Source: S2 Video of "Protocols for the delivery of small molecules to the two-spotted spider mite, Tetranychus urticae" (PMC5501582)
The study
The authors set out protocols for getting small molecules into spider mites (artificial diet, leaf coating, soaking), and for preparing groups of larvae and adults of matched developmental age to use in them.

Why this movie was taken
It belongs to the part on preparing adults. The animals are teleiochrysalis females, the quiescent phase of the deutonymph, which is the last nymph stage. They are of the two-spotted spider mite and lie on a bean leaf (the written protocol uses an empty Petri dish instead). They had been kept in water-saturated air (100% relative humidity) at 18°C, then moved to 50% relative humidity and 26°C. Filming covers the 30 min after this change, in a single view in ordinary colour, with no dye or fluorescent marker. Playback is accelerated 120 times, so roughly 4 s of real time per frame if the 448 frames span the whole recording. No clock or scale bar is visible in the frames supplied; adult females are at most 0.5 mm long.

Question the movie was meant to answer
What, if anything, do the quiescent females do after the change in humidity and temperature, when, and how alike are individuals in timing?

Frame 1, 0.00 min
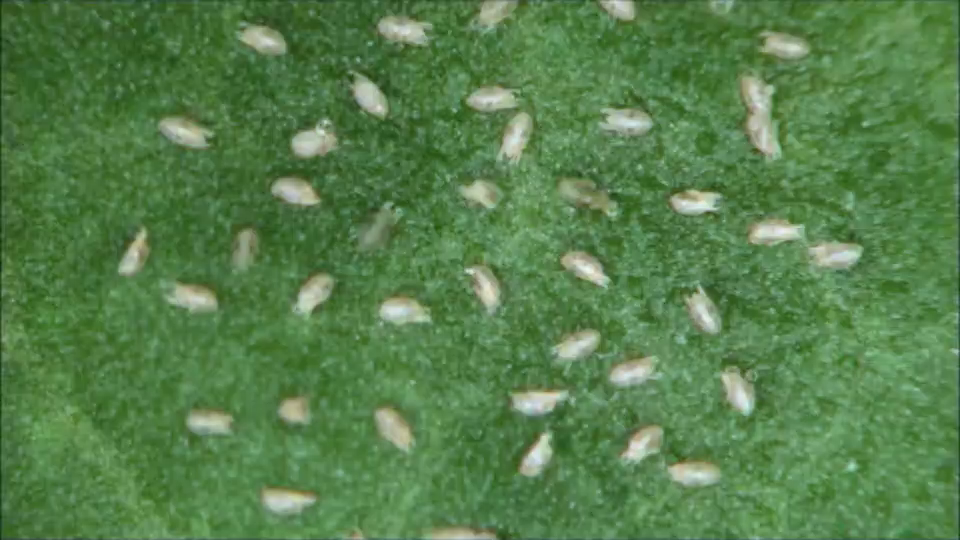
These are spider mites at their last moult, each a nearly finished adult female (a pharate adult) enclosed in the cuticle of the deutonymph. In this species, as known from other work, the quiescent nymph anchors itself to the leaf, stops feeding and stiffens its legs. Its epidermis then separates from the old cuticle and secretes the adult one beneath, and late in the phase air entering between the two layers turns the animal silvery. Ecdysis normally follows when the old skin splits across the back and the female pulls herself out of the two halves.

The experiment asks whether saturated, cool air holds finished females at this last step, and whether drier, warmer air releases them together. Drying could make the old cuticle brittle, while warmth could speed muscle activity; because both change at once, the movie cannot separate them.

Nearly all of the roughly 40 females are now pale and whitish with legs stretched out stiffly, which fits air-filled, late pharate adults waiting to emerge. A few are darker and more translucent, one of them apparently elongated in two parts; they may be less advanced, or already emerging. One frame cannot decide, nor show movement.

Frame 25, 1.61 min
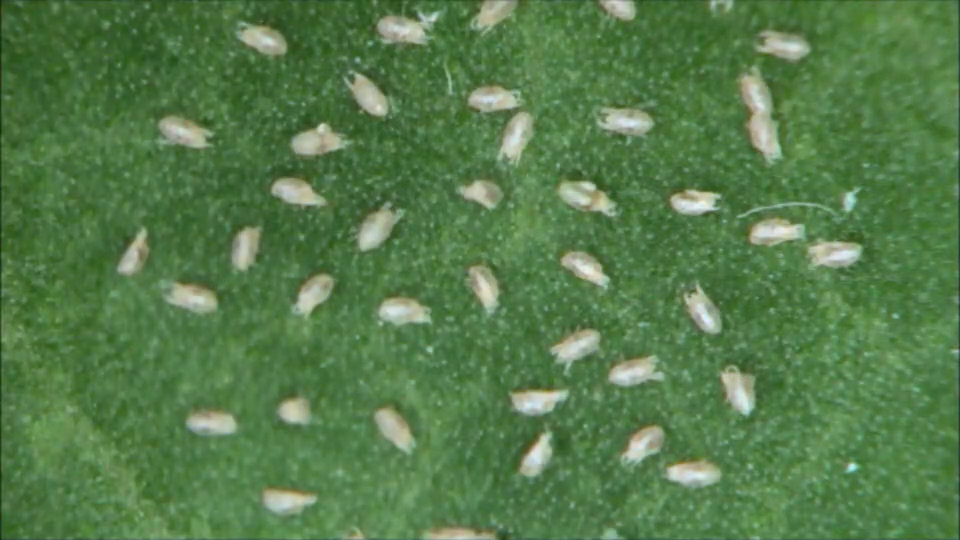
The females are still quiescent, but their surroundings seem to be drying. The few darker, translucent animals turn as pale as their neighbours, most clearly in the last half minute, without changing position. At the same time the leaf loses its glistening, dimpled look, fibres on it become visible, and a small ring beside one female vanishes. The simplest reading is that a film of condensed water, left from the saturated air, is evaporating. Water hides the bright reflection from air around and beneath the old cuticle, and drying restores it. Air newly entering beneath the cuticle could also whiten a female, but would not explain the leaf. Sharpening of the video may add to the effect.

The earlier suggestion that the dark females were less advanced, or already emerging, therefore looks weak; most were probably just wet. No female visibly splits her old skin or walks, so any response to the change takes longer than these first 1.6 minutes.

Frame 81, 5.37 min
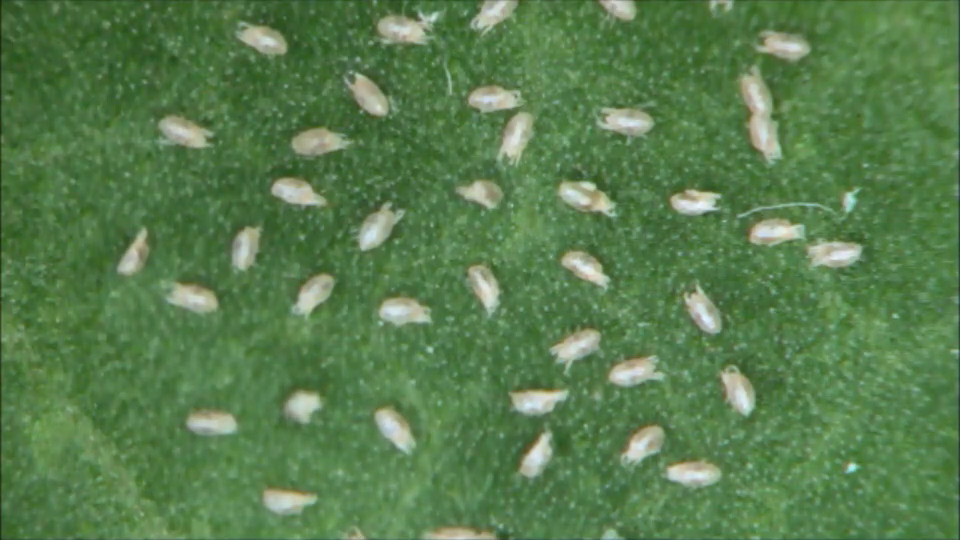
Nearly all the females remain quiescent, so after more than five minutes of drier, warmer air there is still no collective moult. The last traces of water seem to go early: a bright spot on one female's back and a pale fringe along another's flank are gone by about 2.2 min, while both bodies stay in place. If these were droplets, the remaining delay is not simply a wait for surface water to evaporate. Underneath, the old cuticle is probably still losing water and the animals warming, neither of which can be seen directly.

One female is an exception. Short and rounded in outline, probably because she lies tilted or end-on, she shifts slightly from about 4 min, then more clearly after 4.8 min, exposing what look like legs on one side. She may be starting to strain against her old skin, or drying may have tipped a loosely attached body. No split or shed skin is visible, so she is only a candidate first responder.

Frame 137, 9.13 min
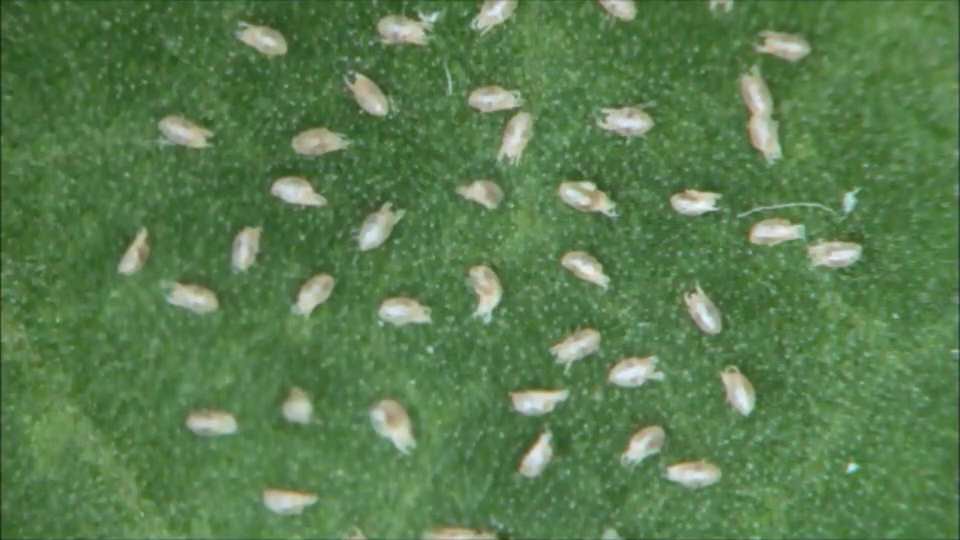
Emergence begins, one female at a time, and in one of them a probable split can be followed. The centrally placed female changes gradually from about 6 min: her straight body narrows at the middle, lengthens and then bends sharply by 9.1 min, with a darker, less silvery patch behind the pale leg-bearing end. A second, below and left of her, whitens from about 7 min. A crease then forms across the middle of her back at about 8.1 min, and within a minute her rear swells and a darker patch opens there.

In this species a line across the mid-back marks cracking of the old skin [PMC10391926], so the crease is probably the split, baring adult cuticle that lacks the reflective air layer. Body-wall muscles, raising fluid pressure, probably do the pushing and bending. The whitening beforehand may mean that the air gap widens as she pulls away inside, though tilting toward the light could look similar. Neither female is free.

The rounded female keeps changing outline and has turned by 9.1 min, which favours active straining over passive tipping. Nearly all the others remain still, so the first responders start minutes apart, perhaps differing in readiness or drying rate.

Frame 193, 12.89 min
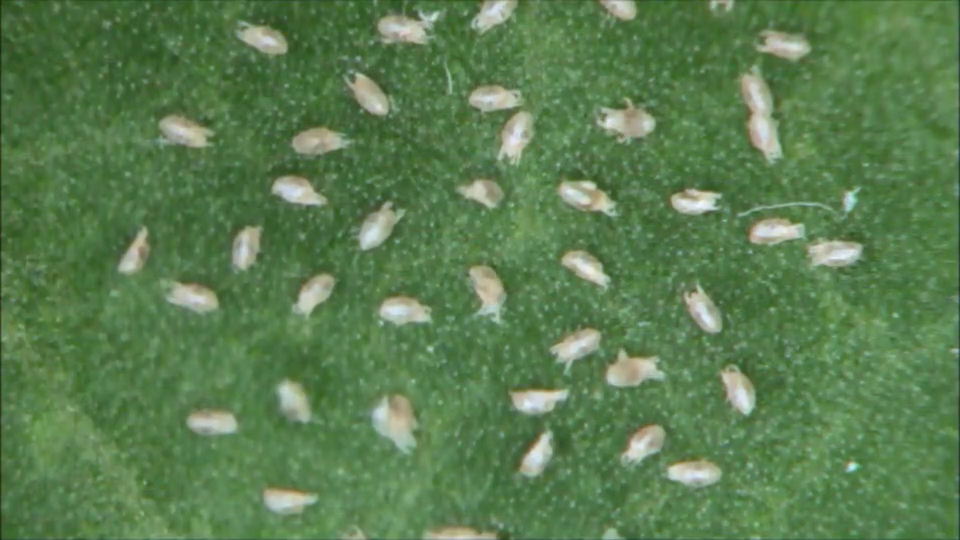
Emergence is spreading, still one female at a time, and the split across the back is now plain. The female right of and below the centre shows a thin dark line across the middle of her silvery back at about 9.7 min. By 10.3 min it is a tan band, and by 12.3 min tan covers most of her middle, with a projection, probably a leg, out to one side. Another, above and right of the centre, shows the same line at about 11.3 min, and by 12.9 min she is broader, tan, with appendages spread from both flanks. The two halves of the old skin probably slide apart, baring tan adult cuticle and freeing the legs. Both whiten for two to three minutes before the line appears while intact neighbours do not, so the air gap may widen first.

The central female unbends into a tan body with pale wisps at the leg-bearing end, possibly emptied leg sheaths. The one below her carries a whitish cap beside a tan middle, perhaps the loosened rear half of the skin. The rounded female keeps turning, which supports active straining.

No female has walked away. About five have responded, starting minutes apart, while most remain still.

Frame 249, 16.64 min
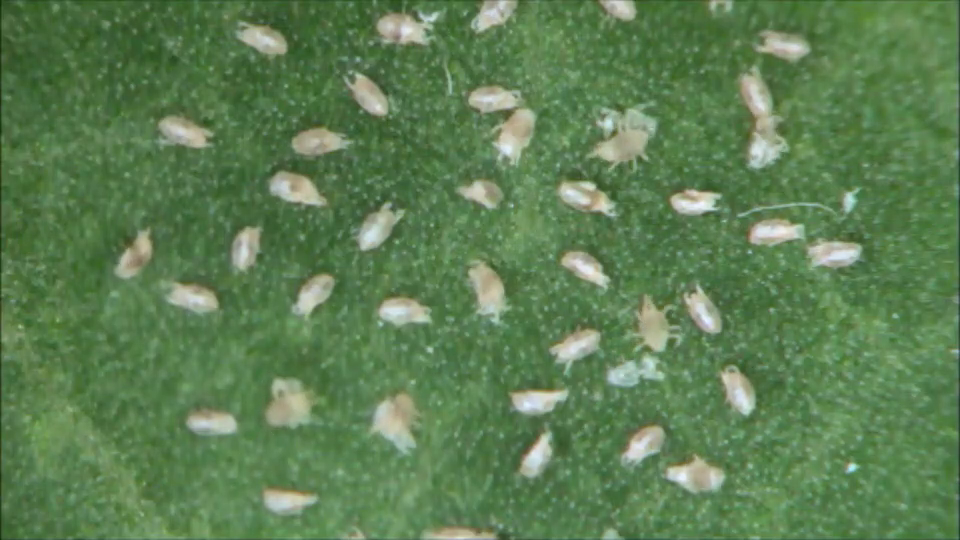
The first females complete ecdysis, and emergence spreads to more of the group. The female right of and below the centre stays partly wrapped in crumpling, whitish skin until about 16.1 min. By 16.6 min she stands beside it, tan, legs spread, leaving a translucent husk in two main lumps, consistent with front and rear halves. The early starter above her slips off hers almost simultaneously. They take about seven and five minutes from the first line across the back, but the final exit takes under a minute, probably once the legs can grip the leaf and pull.

Starting first does not mean finishing first: the central female, changing since about 6 min, remains partly enclosed. The lower of the touching pair swells from about 13.4 min and by 15.5 min works inside a crumpled, whitish bundle of skin; she is still wrapped at 16.6 min. Readiness, posture or how firmly the skin is anchored could explain the differences.

About five others newly bulge, turn tan or show a band across the back, including one at far left and one at lower right. Starts are becoming more frequent, but most females remain quiescent.

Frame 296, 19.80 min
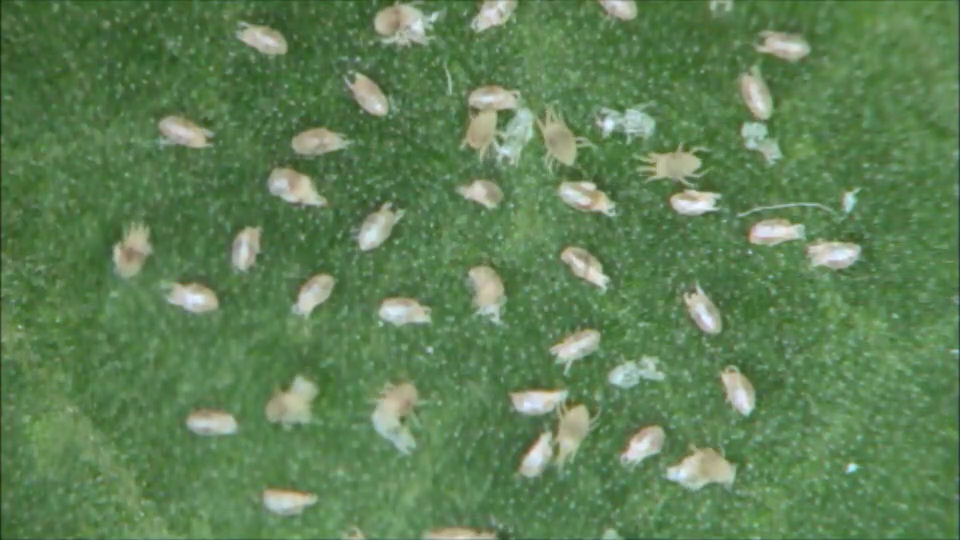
Ecdysis now yields walking adults. The female who left her skin right of and below the centre turns, crosses beside her husk at about 17.7 min and settles between two quiescent females by 19.8 min. Her legs therefore bear weight and step within about a minute of release, although the new cuticle is probably still hardening. Her contact provokes no visible emergence in these neighbours. The female who freed herself above her stands with legs spread for over two minutes, then walks off after 19.3 min.

Two more complete ecdysis between about 18.1 and 18.8 min: one above the centre, and the lower of the upper-right touching pair. The latter climbs over her upper partner as she leaves, yet that partner remains silvery and intact.

Four are free, roughly four to seven minutes after their first visible changes. The central female extends a leg but remains enclosed after nearly 14 minutes. Others, at far left and lower right, expose more tan body; most are still quiescent.

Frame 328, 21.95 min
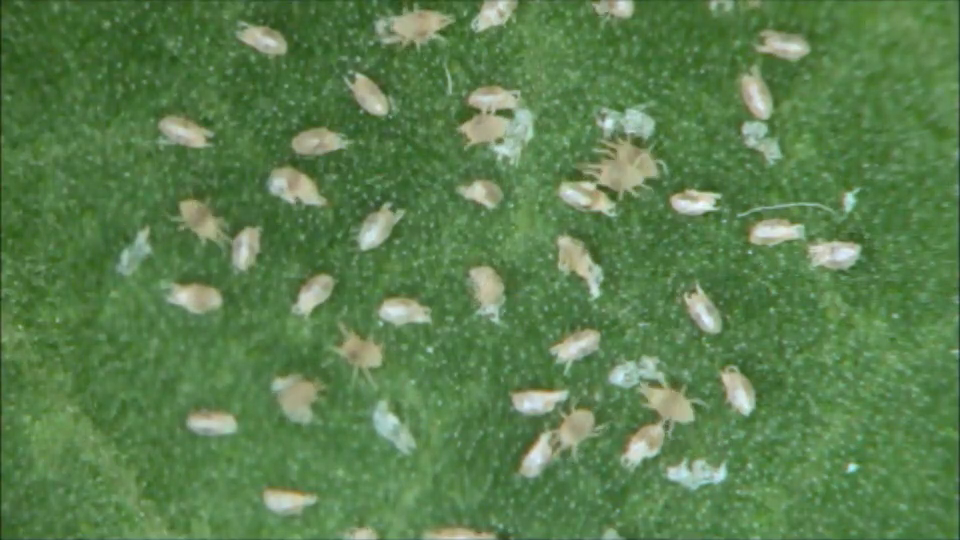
Adult release accelerates: three females leave their skins within about a minute and a half. The far-left and lower-middle females pull clear between about 20.2 and 20.9 min, and the lower-right one by about 21.6 min. Each leaves a pale, translucent husk in place and has walked roughly a body length or more from it by 21.9 min, so their legs also work soon after exit. With a female at the top apparently nearly out beside her husk, about eight are free or almost free.

Two walking adults above the centre converge and overlap by 21.6 min; this may be simple contact during walking rather than a social response.

New splits accompany the exits. A silvery female at left shows a band across her back at about 20.9 min and is mostly tan by 21.9 min, while one at lower right and one at the top edge also begin. The female right of centre goes from mostly silvery to bent, tan and trailing crumpled skin in under two minutes. In contrast, the central female swings a freed leg out repeatedly, yet remains held nearly 16 minutes after starting; she probably lacks grip, or her skin binds. Many neighbours are still quiescent, so timing is loosely clustered rather than synchronous.

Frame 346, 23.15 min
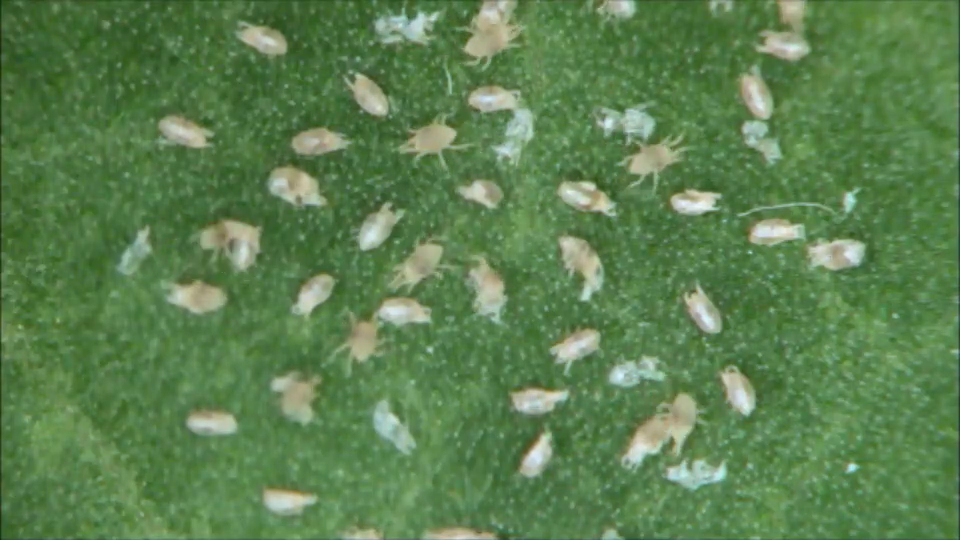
The freed adults now mostly disperse, and no further female clearly completes ecdysis. The overlapping pair above the centre separates within about 12 seconds; one walks more than two body lengths, past several females still in their skins, while the other stays nearby. This supports a chance encounter. The top female leaves her husk and reaches a neighbour, another above the centre walks off from hers after about 22.6 min, and a lower one leaves the view by 22.95 min. Their leg muscles and new cuticle therefore already support sustained walking.

Adults at far left and lower right climb against or over neighbours still in their skins, but no sudden release follows, so contact is not an obvious trigger.

The central female briefly extends a limb at about 22.35 min, yet remains held some 17 minutes after starting. The bent female to her right also still trails skin, so final extraction probably limits them. The far-right female shows a new tan band across her back, perhaps an early split. Many others remain quiescent.

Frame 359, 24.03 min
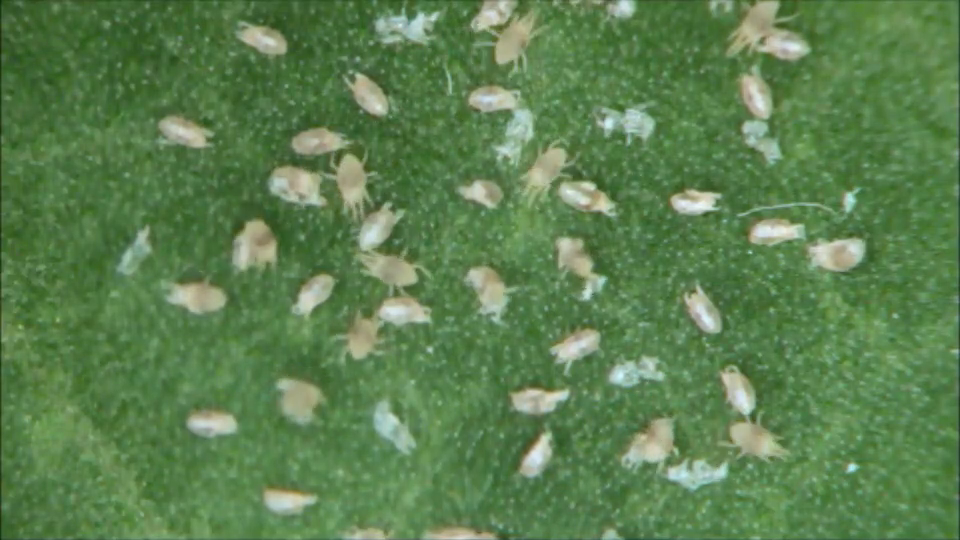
Freed adults keep walking while the slower females struggle with the last part of ecdysis, and no further release is clear. The bent female right of centre makes the most visible progress: her crumpled skin has slid back to a small clump at one end of a mostly bare tan body. Repeated body flexing and gripping probably work it backward. The central female extends a limb again at 24.0 min but stays held, some 18 minutes after starting. The far-right female's tan area widens and her outline rounds out, supporting the suspected early split. Below and right of the central female, a silvery neighbour dulls and gains a small darker patch on her middle, a possible new start.

Above the centre, two adults each walk about two body lengths in under a minute, one stopping beside a silvery female. At lower right, one climbs off a partly emerged neighbour and reaches a quiescent female; at far left, another keeps moving over and around the same neighbour. None of these contacts is followed by prompt release, giving no sign that touch triggers it. Another adult walks in over the upper edge from about 23.2 min and stops against a silvery female at upper right.

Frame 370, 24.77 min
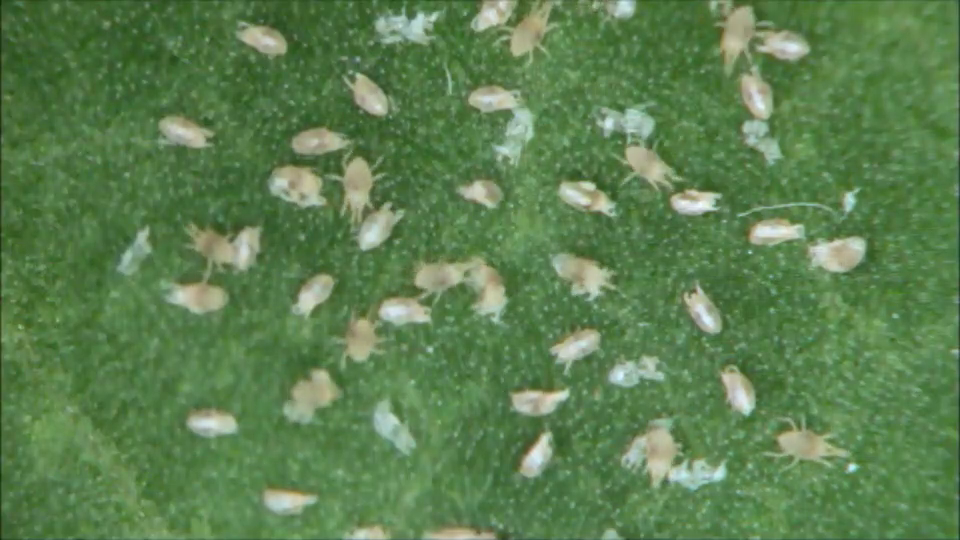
Ecdysis continues in the slow, partly emerged females, but none clearly walks free. The lower-left female repeatedly stretches and swings her body, and by 24.8 min her tan body angles away from a pale mass at one end, probably loosened skin. At lower right, the partly emerged female turns to show more tan body and legs beside whitish skin. The bent female right of centre swings round too, but stays in place, and her release cannot be confirmed. Such swings probably combine muscle contraction and fluid pressure to work the skin loose.

The freed adults keep exploring. One reaches the central female by about 24.4 min and stays in contact, yet she remains attached to her skin almost 19 minutes after starting. At far left, an adult climbs off a neighbour who is still silvery and intact after minutes of contact, further evidence against touch as a trigger. Most females not yet started remain quiescent, so individual readiness probably still sets the timing.

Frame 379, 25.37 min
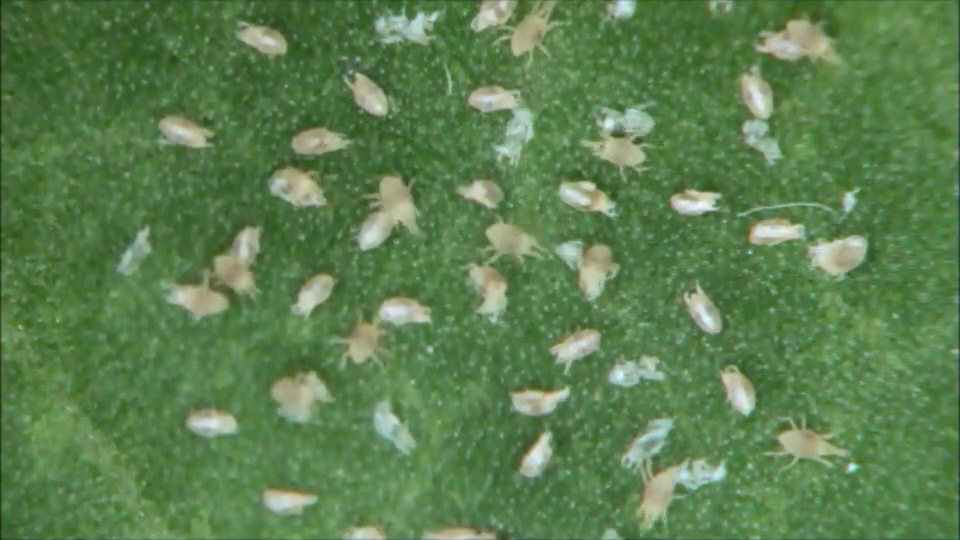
One slow female finishes ecdysis in this half-minute, and another sheds part of her skin. At lower right, the partly emerged female slides out from beside her whitish skin by about 25.0 min, roughly four minutes after she began, and by 25.4 min she stands beyond it, legs spread, leaving the husk next to an older one. The skin stays in place while the body moves off, so anchorage to the leaf probably helps her pull free. The bent female right of centre has swung round, and from about 25.0 min a pale clump slides back off one end of her body. She stays against it, so her ecdysis is not complete.

The lower-left female turns repeatedly but stays over her pale skin. The adult touching the central female leaves by 25.0 min; the central female is still held after 19 minutes, so she is a clear outlier.

Other adults climb onto or around silvery neighbours, including one left of centre and one at upper right, without visible release. Most unstarted females remain quiescent.

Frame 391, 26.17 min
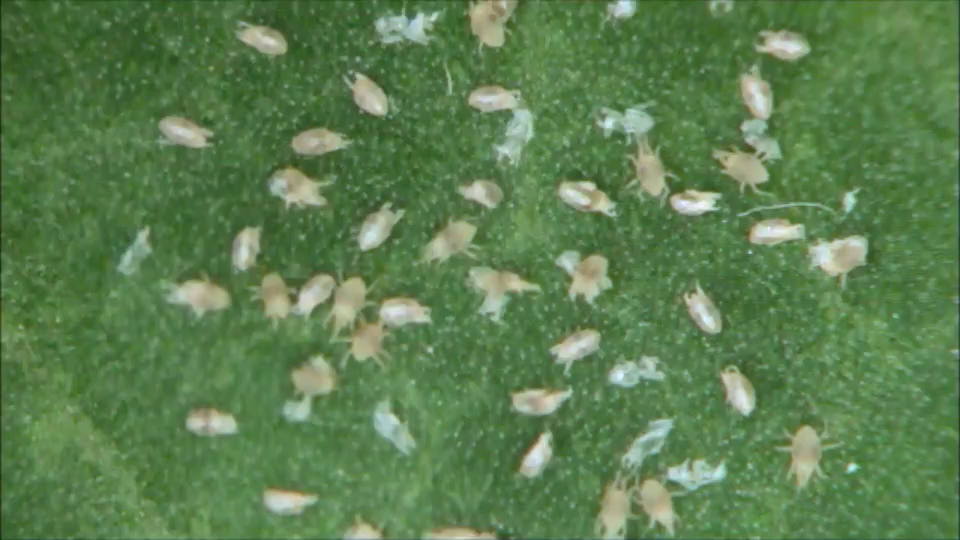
Several late starters are now working two separating pieces of old skin off opposite ends of the body, as expected from a split across the back. The lower-left female swings with a pale lump at each end between about 25.6 and 25.9 min; by 26.2 min she is mostly bare beside one lump, though not clearly free. The far-right female's widening tan middle now lies between pale end pieces, with a leg apparently out. The left female, tan since about 21 min, pushes legs out at her flanks. Pressure and flexing probably push the halves apart before the legs pull clear.

The central female finally swings a tan, leg-bearing end out sideways from trailing skin, after about 20 minutes. The bent female to her right still sits against her clump. To the left of the lower-left female, an untouched silvery neighbour whitens and then gains a dark band across her back by about 26.1 min, a new split.

Adults at upper right, far left and left of centre walk away from neighbours that remain silvery and intact, again giving no sign that touch triggers emergence.

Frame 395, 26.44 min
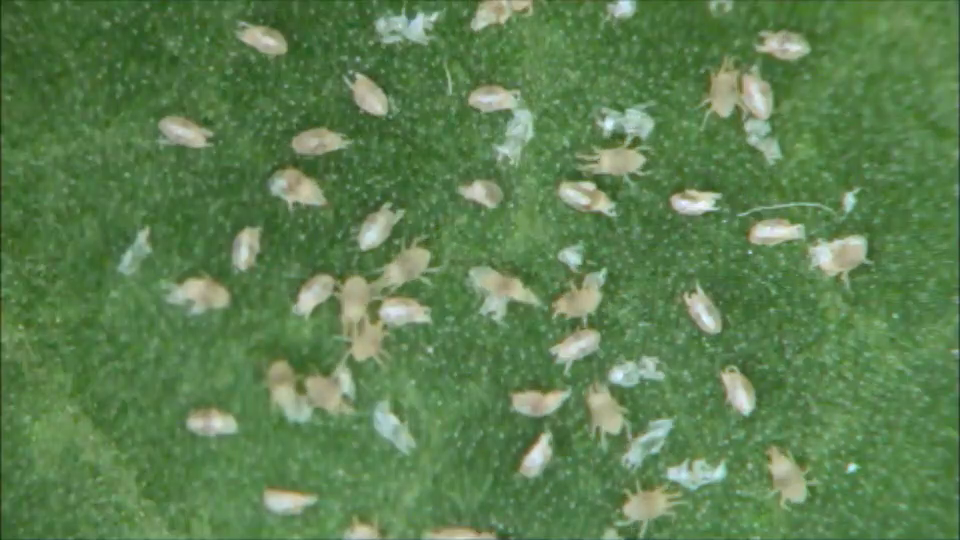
Two late females shed their old skin one half at a time, as a split across the back predicts. The bent female right of centre shifts away from her pale clump between about 26.31 and 26.38 min, leaving it on the leaf. At 26.44 min, however, a second whitish piece still trails from her other end. The lower-left female likewise turns beside one detached lump with another piece apparently still attached. Each half probably has to be worked off separately, so losing the first is not the end of ecdysis.

The central female swings her freed end first up, then down, within seconds. Her muscles are clearly active, so trailing skin rather than weakness probably holds her. Below and right of her, the dulling silvery female bows and turns tanner in the middle, strengthening the suspected start.

Free adults cover up to about two body lengths in several seconds. One reaches the lower-left female, and others come against silvery females at upper right and left of centre. No contact is followed by immediate release. At upper right, a silvery female that had been climbed on until about 25.6 min begins to darken across her back at about 26.4 min, with no adult on her.

